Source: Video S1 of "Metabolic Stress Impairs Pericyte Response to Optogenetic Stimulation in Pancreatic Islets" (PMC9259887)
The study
The authors ask how metabolic stress affects pericytes, the cells that line capillaries, in mouse pancreatic islets. Male mice were fed a normal diet or a high-fat diet (63% of calories from fat) for 16 weeks from six weeks of age. Blood flow was filmed in the exposed pancreas of anaesthetised mice, and in other movies pericytes were stimulated with light.

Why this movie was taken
It shows basal blood flow, without light stimulation, in one islet per diet. Left: normal diet. Right: high-fat diet. Grey is fluorescent D2-dextran injected into a vein, which fills the vessels; red blood cells are unlabelled and appear as dark shadows moving in the bright plasma. The exact genotype is not stated for this movie. Single focal plane, epifluorescence microscope with ×20 objective, 150 frames/s, 3.3 s in total. Each panel covers about 385 µm wide by 224 µm high.

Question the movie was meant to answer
What do the islet vessels and the movement of red blood cells through them look like under each diet?

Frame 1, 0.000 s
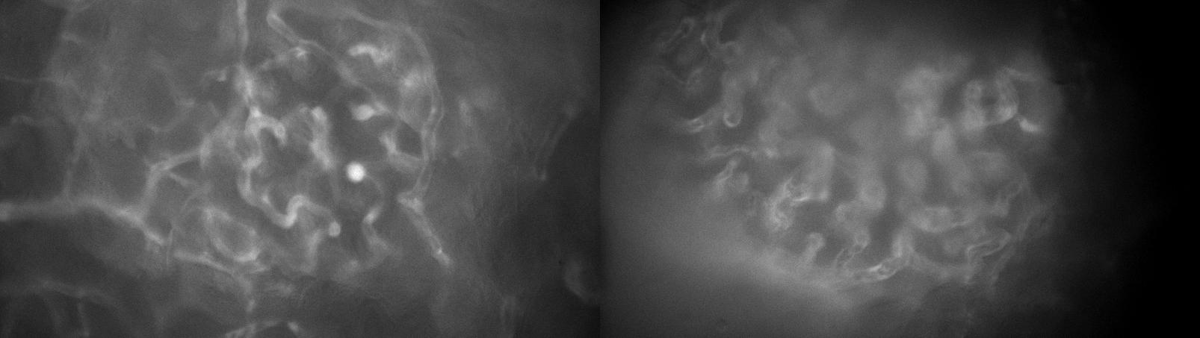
A pancreatic islet is a cluster of endocrine cells threaded by a dense, winding capillary bed. Beta cells sense glucose from this blood and release insulin into it across thin, fenestrated endothelium. Pericytes wrap the capillaries and, as known from other work, can contract to narrow them, so they help set how much blood each islet receives. Here the system is left unstimulated, to compare resting perfusion after normal or high-fat feeding, a diet that in mice typically enlarges islets as insulin demand rises.

Both islets are perfused, since dextran-labelled plasma fills their vessels. In the normal-diet islet, narrow coiled capillaries join larger vessels at its edge, and a finer network runs through the surrounding exocrine tissue. The high-fat islet has a broader field of loops, many of which look wider, though defocus exaggerates width. Several loops carry bright plasma along their walls around a darker core, probably red cells travelling in the centre. In the close-up, such segments sit at the islet margin, while the tissue outside is hazy with few resolvable capillaries; deeper, out-of-focus vessels or leaked dextran could both produce that haze. A single frame cannot give flow speed or direction, and one islet per diet cannot establish a diet effect.

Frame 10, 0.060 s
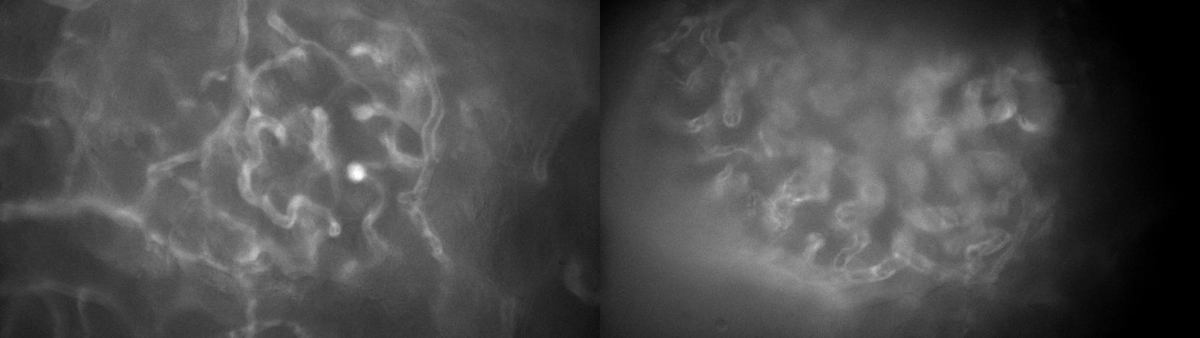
Blood is moving through the normal-diet islet as a mixed stream of plasma and red cells. In its winding central capillary, the dextran column thins and breaks at a bend by about 0.02 s, then fills again by 0.04 s, while the vessel's path stays the same. Unlabelled red cells displacing plasma, probably singly or in short trains, would produce this. The shadows shift along the vessel from frame to frame, down from its arch toward its lower bend at roughly 1 mm/s, or about 7 µm per frame. Blood also runs along the far-margin vessel, at about 0.6 mm/s. Pericyte contraction is an unlikely cause of changes this brief, since in mouse brain even its fast phase spans a few seconds (PMC7201096).

In the high-fat islet, the dark cores and bright bands inside marginal loops also rearrange between fixed walls, which supports the earlier red-cell reading and shows that these loops are carrying flow. In the lower marginal loop and its neighbours the shadows advance at about 0.3 to 0.4 mm/s, slower than in the normal-diet vessels named here. Its deeper loops are too blurred to judge yet, and one islet per diet cannot make this a diet effect.

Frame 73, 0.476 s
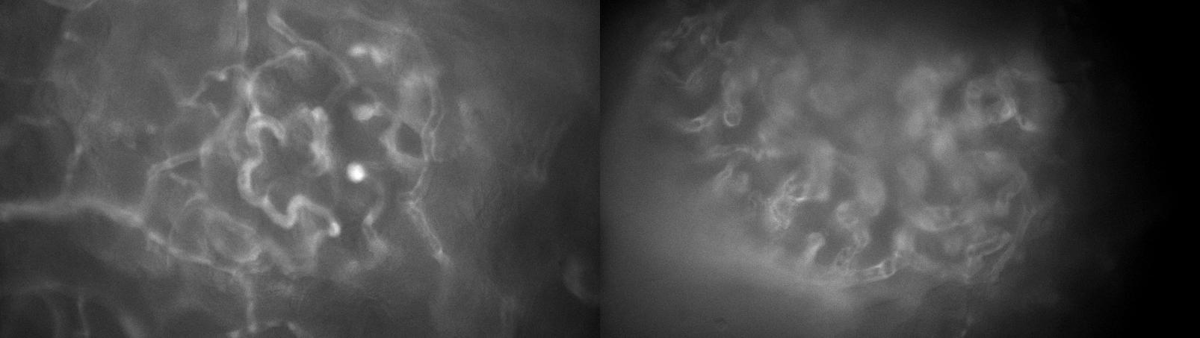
Flow through the lower part of the normal-diet islet's winding central capillary almost stops for about a tenth of a second, then restarts. Cells there move at about 1 to 1.3 mm/s until about 0.2 s, slow from 0.22 s, and creep at about 0.1 mm/s from 0.28 to 0.36 s, when individual shadows stay nearly in place. Plasma collects in the middle bend above them. From about 0.37 s the whole stretch moves off together, and the plasma column sweeps through the lower bend by 0.48 s at more than 1 mm/s.

Upstream, the arch keeps flowing at about 0.8 mm/s and the descending limb at about 0.6 to 0.75 mm/s, so blood probably leaves by a side branch that meets the middle bend. A dark body about 8 µm long sits at the corner where the arch meets the descending limb over the same period, and plasma is confined to the opposite edge of the lumen. It could be a leukocyte or a clump of red cells that redirects flow at this junction. The coincidence in time suggests a link but does not prove it, and a block farther downstream would also fit. The vessel's course holds, and so quick an onset and release does not suggest pericyte constriction.

In the high-fat islet, the marginal loops keep flowing at a steady 0.3 to 0.4 mm/s. One short tapered branch off the far-margin capillary ring is an exception: a single dark cell or clump hardly moves there from about 0.2 s.

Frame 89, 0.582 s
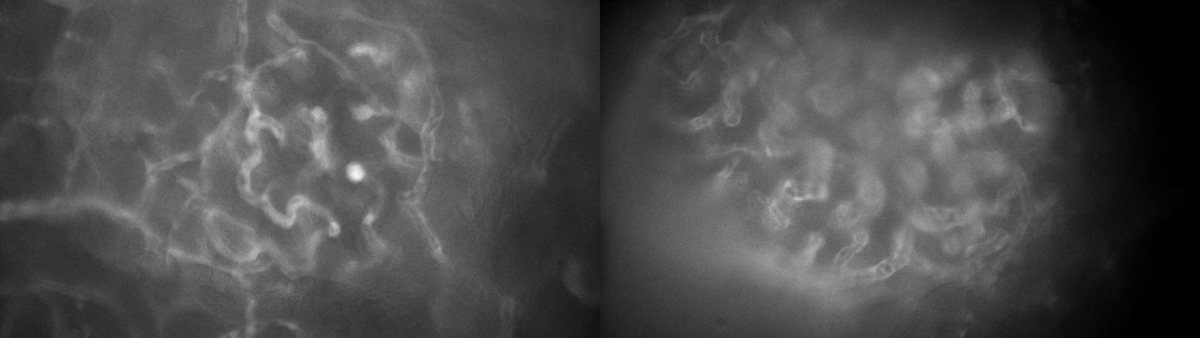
Flow also reaches deeper, out-of-focus loops of the high-fat islet, which I had called too blurred to judge. Near one edge, a rounded loop segment brightens around 0.51 to 0.53 s and is dimmer and more diffuse by 0.58 s, while its neighbours become patchier. Their positions hold, so plasma and red cells are probably exchanging within stable vessels; blurred bands drift along several deep loops at roughly 0.1 to 0.5 mm/s. The adjoining marginal loop keeps a bright junction and dark interior, and by 0.58 s a loop at the islet's lower margin resolves into dark cores between bright edges, consistent with successive red cells or clumps. The cell lodged in the tapered branch has barely shifted.

In the normal-diet islet, the central capillary is back to about 1.3 mm/s, with no second stall. Plasma still fills much of its length behind the released column, but its upper stretch looks narrower and more broken by 0.58 s, so cells are probably returning. Its path is unchanged, and about 0.1 s is too brief to suggest pericyte constriction.

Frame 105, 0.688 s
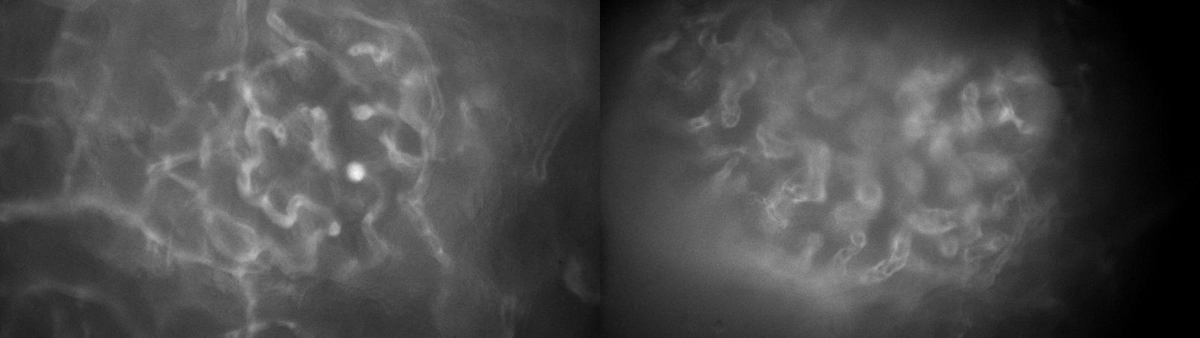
Red cells are still passing through the high-fat islet's marginal loops in changing arrangements. In one loop, a dark core ringed by plasma sits in the arch at about 0.60 to 0.64 s. Bright plasma marks the junction at 0.655 s, a dark core is back by 0.67 s, and the pattern is fragmented by 0.69 s. The loop's outer course holds, so its contents are probably turning over within hundredths of a second. Even this loop fills intermittently, which weakens my suggestion of steadier cell filling under high-fat diet. The haze outside dims by about 13% from its level at 0.48 s, reaching a minimum at 0.69 s, while the far-margin ring brightens and sharpens. A small shift of the tissue through focus, perhaps a breath, would do both.

In the normal-diet islet, the winding central capillary's upper stretch is bright and broad again by 0.69 s, so the earlier thinning was brief. Cells in its lower part speed up to almost 2 mm/s at about 0.67 s, probably as a pressure pulse passes. The round bright spot lies on the course of a flowing capillary: cell shadows run up to it on one side and leave on the other, and its own brightness flickers with them. It is therefore probably a plasma-filled segment seen end-on, where the vessel turns along the optical axis.

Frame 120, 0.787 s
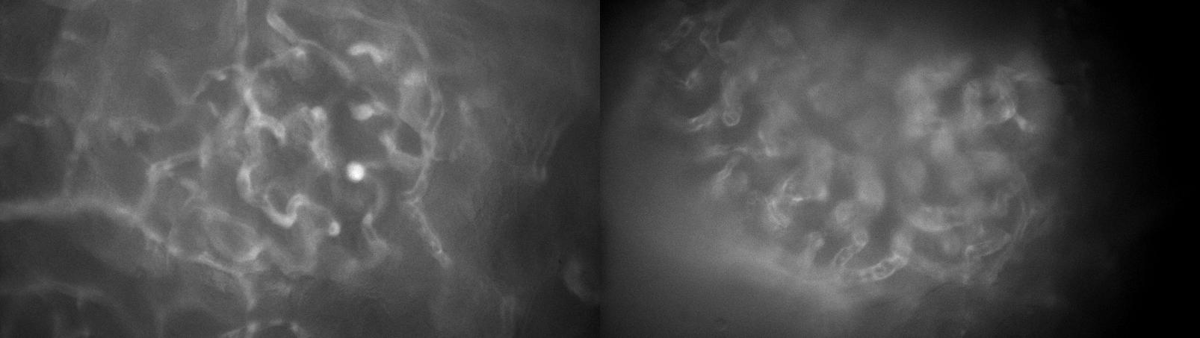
Red cells are passing through one lower marginal loop of the high-fat islet in file: by 0.75 s and again at 0.79 s, dark compartments separated by thin plasma bridges lie along it, like rungs of a ladder. The compartments advance along the loop at about 0.35 mm/s. Such spacing suggests single cells or small clumps following one another, so this loop is probably not wide enough for many cells abreast, despite its apparent width. Deeper in the same islet, a rounded loop starts as a plasma ring around a dark core, then fills in and blurs from about 0.75 s. Cells leaving its centre could do this, but the outside haze recovers over the same tenth of a second, so tissue moving back through focus is as likely a cause. In the tapered branch of the far-margin ring, the lodged cell or clump has begun to creep outward, at about 0.02 to 0.03 mm/s.

In the normal-diet islet, the winding central capillary keeps plasma in its lower bend, but its middle stretch is faint by 0.79 s, so cells have probably re-entered there. A narrow capillary at the far margin looks beaded, consistent with single-file cells. All these vessels keep their courses, so content is changing rather than calibre.

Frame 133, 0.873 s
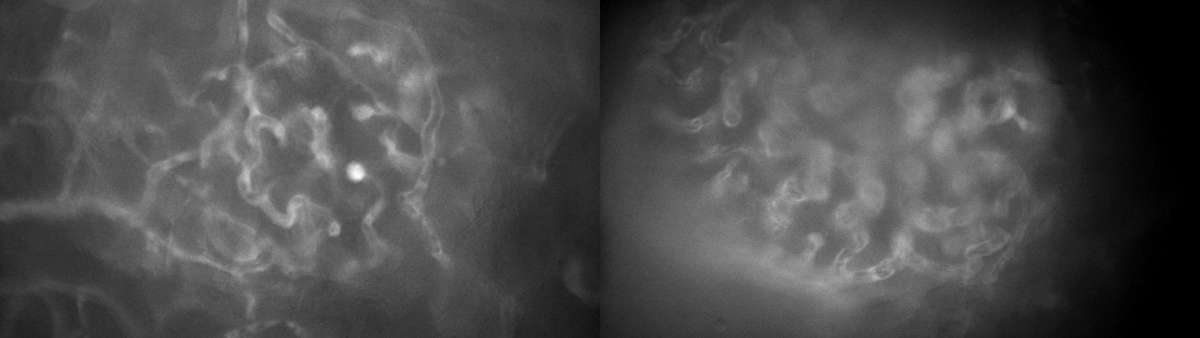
Red cells keep moving through the high-fat islet's marginal vessels, but with changing spacing. The lower loop keeps its ladder of dark compartments until about 0.85 s. By 0.87 s it shows a longer dark core between plasma edges with fewer rungs. Its cells have not changed speed, at about 0.35 mm/s, so they are probably packed more closely. In the close-up, a neighbouring tangle of loops reshuffles its bright strands from frame to frame, while a small plasma ring around a dark centre persists, probably a vessel turning through the focal plane. The haze outside is back to its earlier level by 0.87 s, so its dimming was a passing movement rather than loss of dextran.

In the normal-diet islet, plasma refills the middle of the winding central capillary by about 0.81 s, so that cell-rich spell was also brief. A branch at the near margin brightens from about 0.85 s, while the long far-margin vessel becomes outlined around a darker core by 0.87 s. These opposite changes along stable vessel courses again favour uneven cell delivery over an islet-wide change in calibre.

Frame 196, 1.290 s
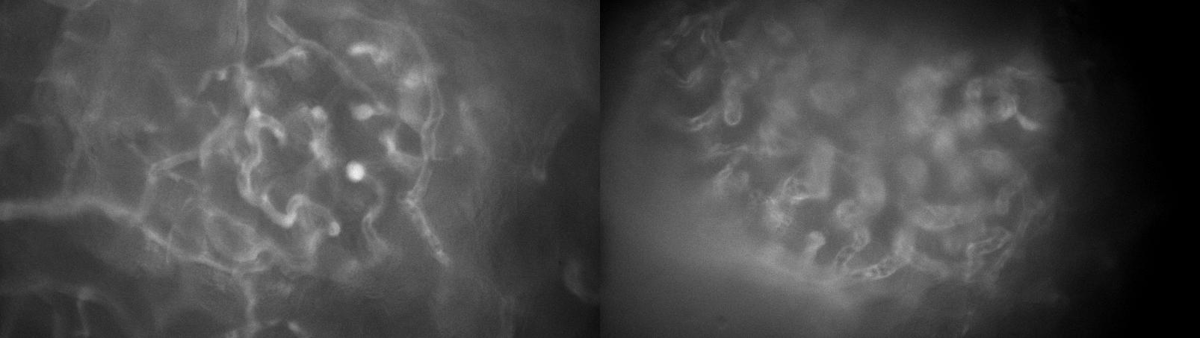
Red cells keep arriving unevenly in both islets, with no sustained shift in perfusion over these 0.4 s. In the high-fat islet, the lower marginal loop is plasma-rich at about 0.94 s, has an elongated dark core by 1.01 s, and shows a ladder of dark compartments again by 1.29 s. The longer core at 0.87 s was therefore a passing arrangement of cells. A nearby rounded profile loses its clear plasma ring around 1.09 s and regains it by 1.22 s, so blood is probably moving through a vessel that turns out of the focal plane. A short neighbouring vessel stays evenly bright, but blur could hide cells inside it. The creeping cell has left the tapered branch by about 0.93 s, and plasma fills the branch afterwards.

In the normal-diet islet, the central capillary's flow quickens again at about 1.05 s, some 0.38 s after the last surge, as a repeating pressure pulse would cause. The capillary looks more dark-cored around 1.15 s, then plasma fills its lower bend by 1.29 s. The far-margin vessel becomes bright and beaded along its lower stretch, consistent with cells separated by plasma. Outer walls hold their courses in both islets, giving no sign of pericyte-driven narrowing, though constriction could develop over longer times than this.

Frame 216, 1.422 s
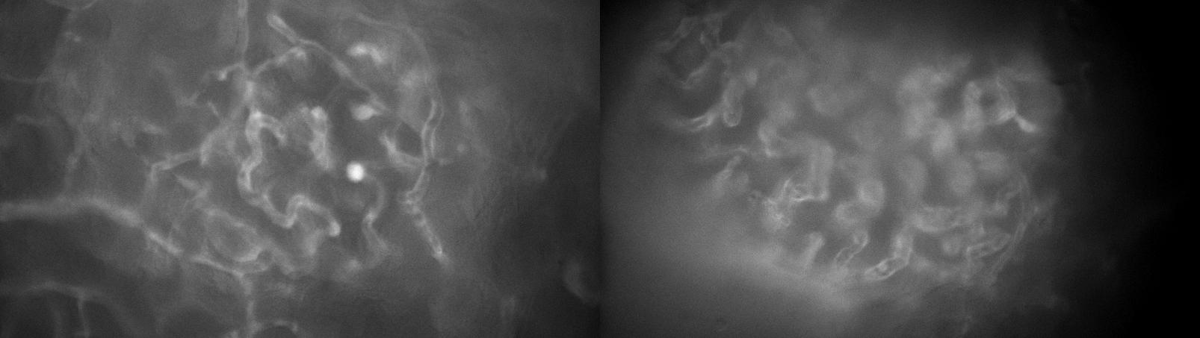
Red cells re-enter the normal-diet islet's winding central capillary, ending its latest plasma-rich spell. Its arch and lower bend, largely filled with plasma at 1.29 s, show darker cores between thin bright edges by 1.42 s. The neighbouring coil also looks more hollow, while the far-margin vessel's lower stretch stays bright and beaded, consistent with cells separated by plasma still passing.

In the high-fat islet, a capillary ring roughly 30 µm across keeps its course at the far margin while its bright strands shift, with plasma brightest at one junction around 1.31 s. Its dark centre is probably islet tissue, since it is too large and persistent to be one red cell. The tapered branch beside it stays bright throughout, with no cell entering, so it is probably receiving almost only plasma for now. At the lower margin, a short vessel that looked evenly bright at 1.29 s is dimmer and streaked by 1.42 s, so cells probably do enter it. The deeper profiles change little.

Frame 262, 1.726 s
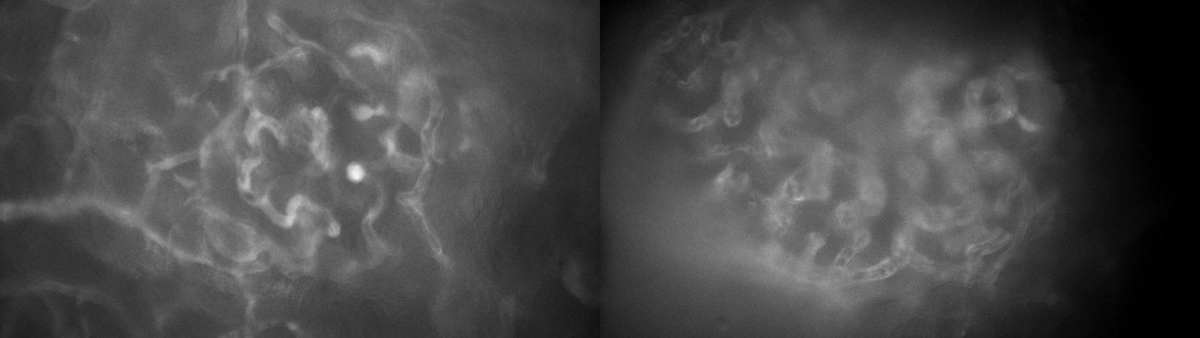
Individual red cells, or small clumps, are probably passing through the high-fat islet's far-margin capillary ring, where shadows advance along the limb toward the tapered branch at about 0.35 mm/s. One limb shows a plasma ring around a dark core about 5 µm across at 1.475 s, close to the size of a mouse red cell, and this becomes two stacked compartments by 1.52 s. The pattern has blurred by 1.57 s, then a similar core sits at the ring's junction at 1.63 s. The ring is clearest near 1.52 s because the outside haze dips again then, 0.83 s after its first minimum. That interval, about 72 per minute, fits breathing of an anaesthetised mouse (about 75 per minute after long anaesthesia, PMC4858227). The tapered branch stays bright. In the lower marginal loop, a ladder of compartments returns by 1.73 s, so file-like passage recurs there.

In the normal-diet islet, the winding central capillary regains plasma by about 1.52 s, but its descending limb looks broken by 1.73 s while the lower bend stays bright, probably as cells enter from one part. The far-margin vessel's lower stretch loses its beading and dims from about 1.66 s, so cells are probably packed too closely to separate. Vessel courses remain stable in both islets.

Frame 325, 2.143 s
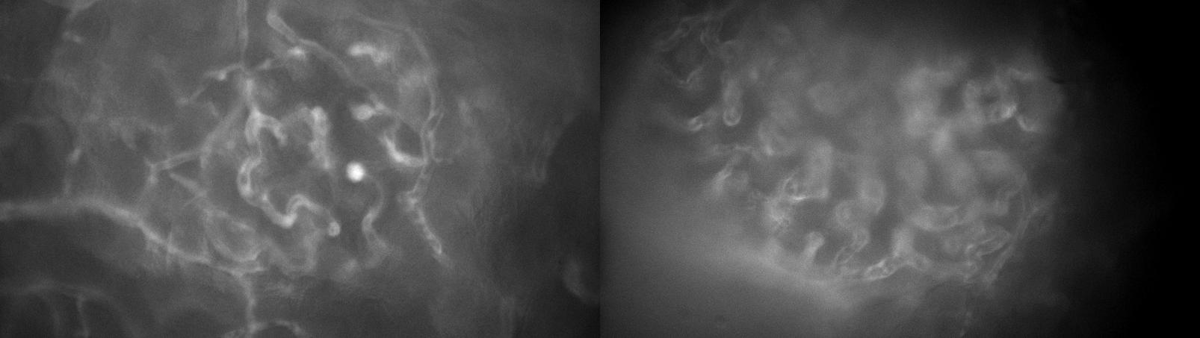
Red cells pass through the normal-diet islet's winding central capillary in changing arrangements, with no lasting change in its calibre. The descending limb, broken at 1.73 s, carries a smoother plasma column by about 1.93 s. A long dark core then runs between plasma edges in its middle bend at 2.08 s. By 2.14 s the bend holds smaller dark spots about 5 µm across, close to mouse red-cell size, so a packed train has probably given way to separated cells. The lower bend stays mostly bright. In the far-margin vessel, brightness and beading return along the lower stretch by 2.08 to 2.14 s, so plasma gaps have opened between its cells after the packed train.

In the high-fat islet, the lower marginal loop shows compartments repeatedly until they blur at 2.14 s. Its shadows keep their speed of about 0.33 mm/s, so the blur does not mean slowed flow. From about 1.9 s a dark cell or clump enters the tapered branch and creeps outward at about 0.04 mm/s, roughly a tenth of the ring's speed. This branch is therefore poorly perfused by cells, after about a second of plasma only. The far-margin ring is also poorly defined at 2.14 s, as expected between two of the recurrent breathing-like shifts.

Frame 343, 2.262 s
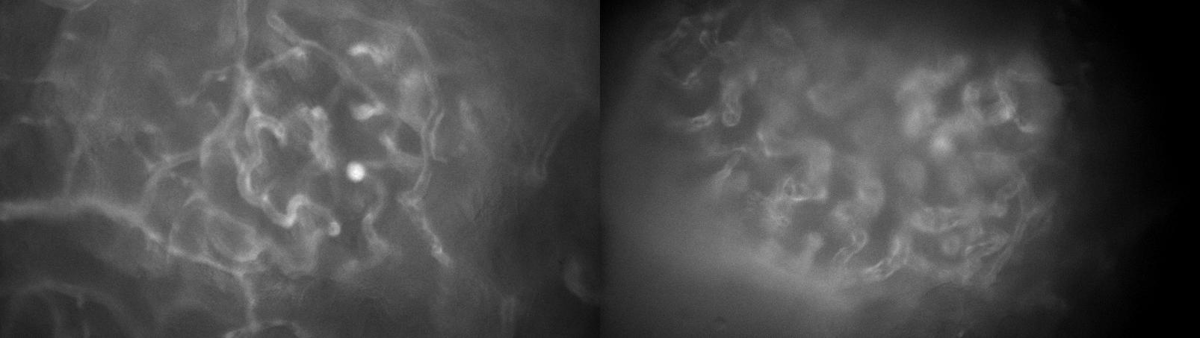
A bolus of plasma crosses a short vessel in the normal-diet islet and red cells follow it. The bolus leaves the far-margin vessel's junction and runs inward, brightest at about 2.14 s, and is gone by 2.18 s. The vessel is darkest at about 2.18 to 2.20 s and has recovered most of its usual brightness by 2.26 s, while the winding central capillary nearby stays filled. This is probably a local gap in cells followed by a dense train, rather than an islet-wide drop in flow. Dark cores come and go in the central capillary's arch. The far-margin vessel's lower stretch is bright and beaded until about 2.21 s, then smoother and dimmer, perhaps as more closely packed cells arrive.

In the high-fat islet, the far-margin ring is well defined again around 2.22 to 2.24 s, so its blurring at 2.14 s was temporary. Its strands are rearranged by 2.26 s. Another dark body is entering the tapered branch. At the lower margin, a short vessel shows a small plasma ring near 2.20 s and a longer dark core by 2.26 s, further evidence that cells enter it. Vessel courses hold, with no sign of sustained constriction.

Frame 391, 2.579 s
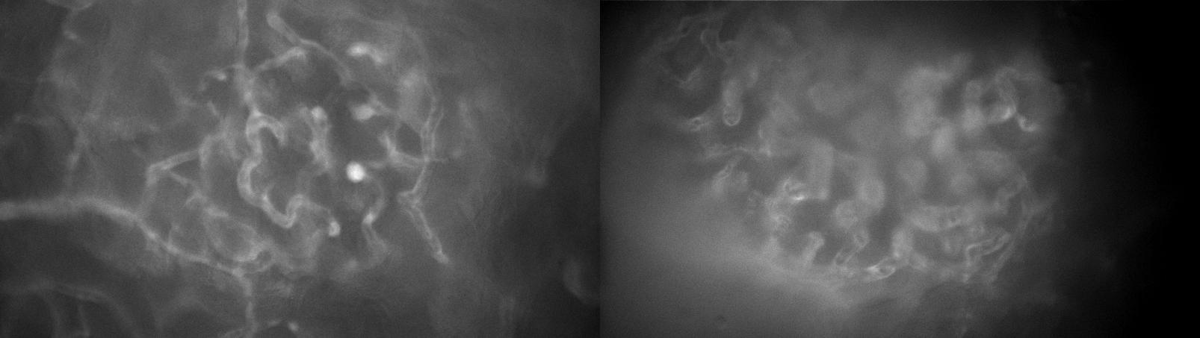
Plasma and red cells keep turning over where the high-fat islet's far-margin ring meets its deeper loops. A blurred segment running inward from the ring is bright at 2.315 s, and beside it one limb of the ring shows bright edges around a dark core until about 2.37 s. By 2.47 to 2.53 s both have faded. The outside haze dips for a third time at 2.36 s, so tissue moving through focus explains much of this brightening and fading, and it cannot be read as cells displacing plasma or as a fall in flow. A real change occurs in the tapered branch, which thins and dims near 2.37 s and then brightens. Dark cells or clumps now enter it one after another and creep outward at about 0.03 mm/s, so it does receive cells, slowly, contrary to my mostly-plasma suggestion.

In the normal-diet islet, the short vessel joining the far-margin vessel is back to its usual brightness by about 2.28 s, so the cell-rich spell after its plasma bolus lasted only about a tenth of a second. The winding central capillary stays perfused along an unchanged course. Neither islet shows sustained narrowing.

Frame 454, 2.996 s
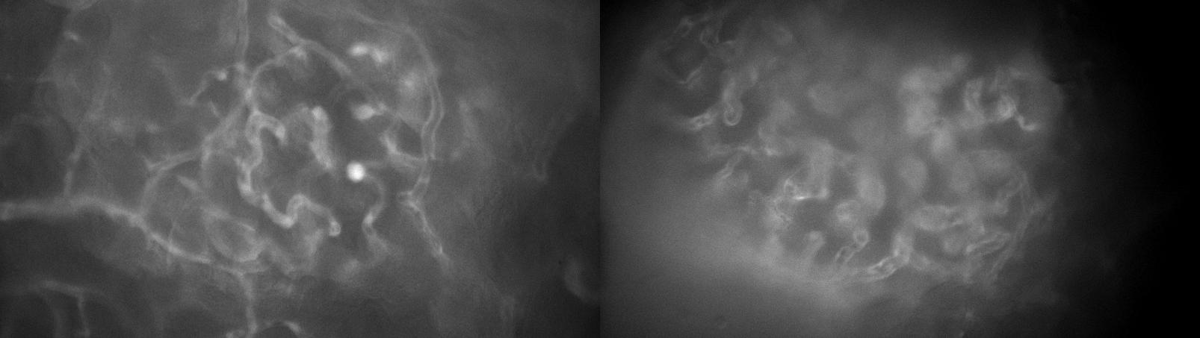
Red cells pass through the normal-diet islet's winding central capillary as separated cells, followed by plasma. Small dark gaps about 5 µm across, close to mouse red-cell size, sit in its arch at about 2.79 to 2.86 s, and plasma fills the arch by 3.00 s. The far-margin vessel's upper stretch then shows a darker core between plasma edges, probably as cells fill its centre. A curved capillary and, by 2.92 s, a faint thin branch meet the bright spot, which supports its reading as part of a flowing vessel turning along the optical axis.

In the high-fat islet, a short marginal vessel brightens sharply at one end near 2.79 s, dims by 2.86 s and shows dark compartments by 3.00 s. A plasma-rich stretch moves through it at about 0.3 mm/s, with cells behind. The lower marginal loop is smoother at 2.86 s and compartmented again by 2.92 s. Vessel courses hold in both islets, so the changes again favour passing blood over altered calibre.

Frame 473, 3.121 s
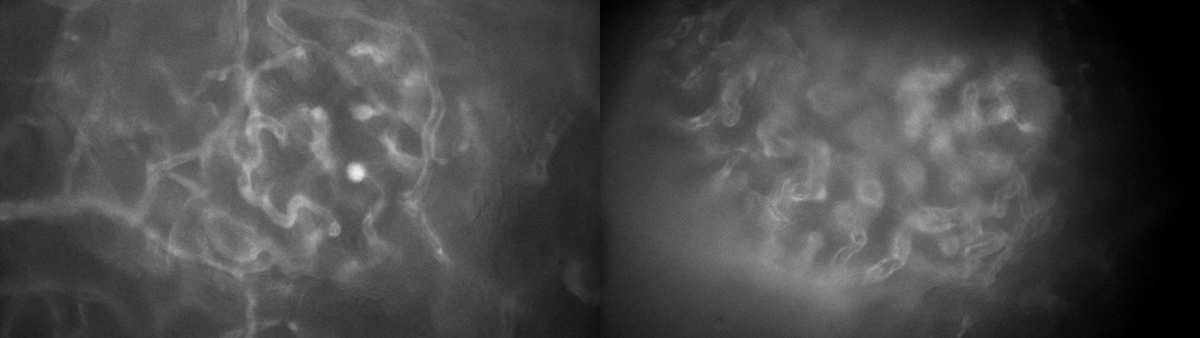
Plasma and red cells keep changing places in both islets without a lasting shift in perfusion. In the normal-diet islet, the inner limb beside the winding central capillary is an almost continuous plasma column at 2.996 s but is broken into bright segments by 3.12 s, and dark cores return to the arch, so cells have probably followed the recent plasma-rich spell. At the near margin, plasma outlines a forked capillary more clearly from about 3.02 s while a neighbouring curved vessel fades, consistent with uneven cell delivery between adjacent branches.

In the high-fat islet, a short outer-margin vessel changes from two plasma edges around a dark core to a bright segment that differs from frame to frame, so its blood turns over within hundredths of a second. A deep profile, filled and diffuse at first, becomes a plasma ring around a dark centre by 3.12 s. The outside haze is dimming again at the same time, by about 9%, on the schedule of the earlier breathing-like shifts. The ring may therefore show the vessel moving into focus rather than cells entering it. Vessel courses hold.

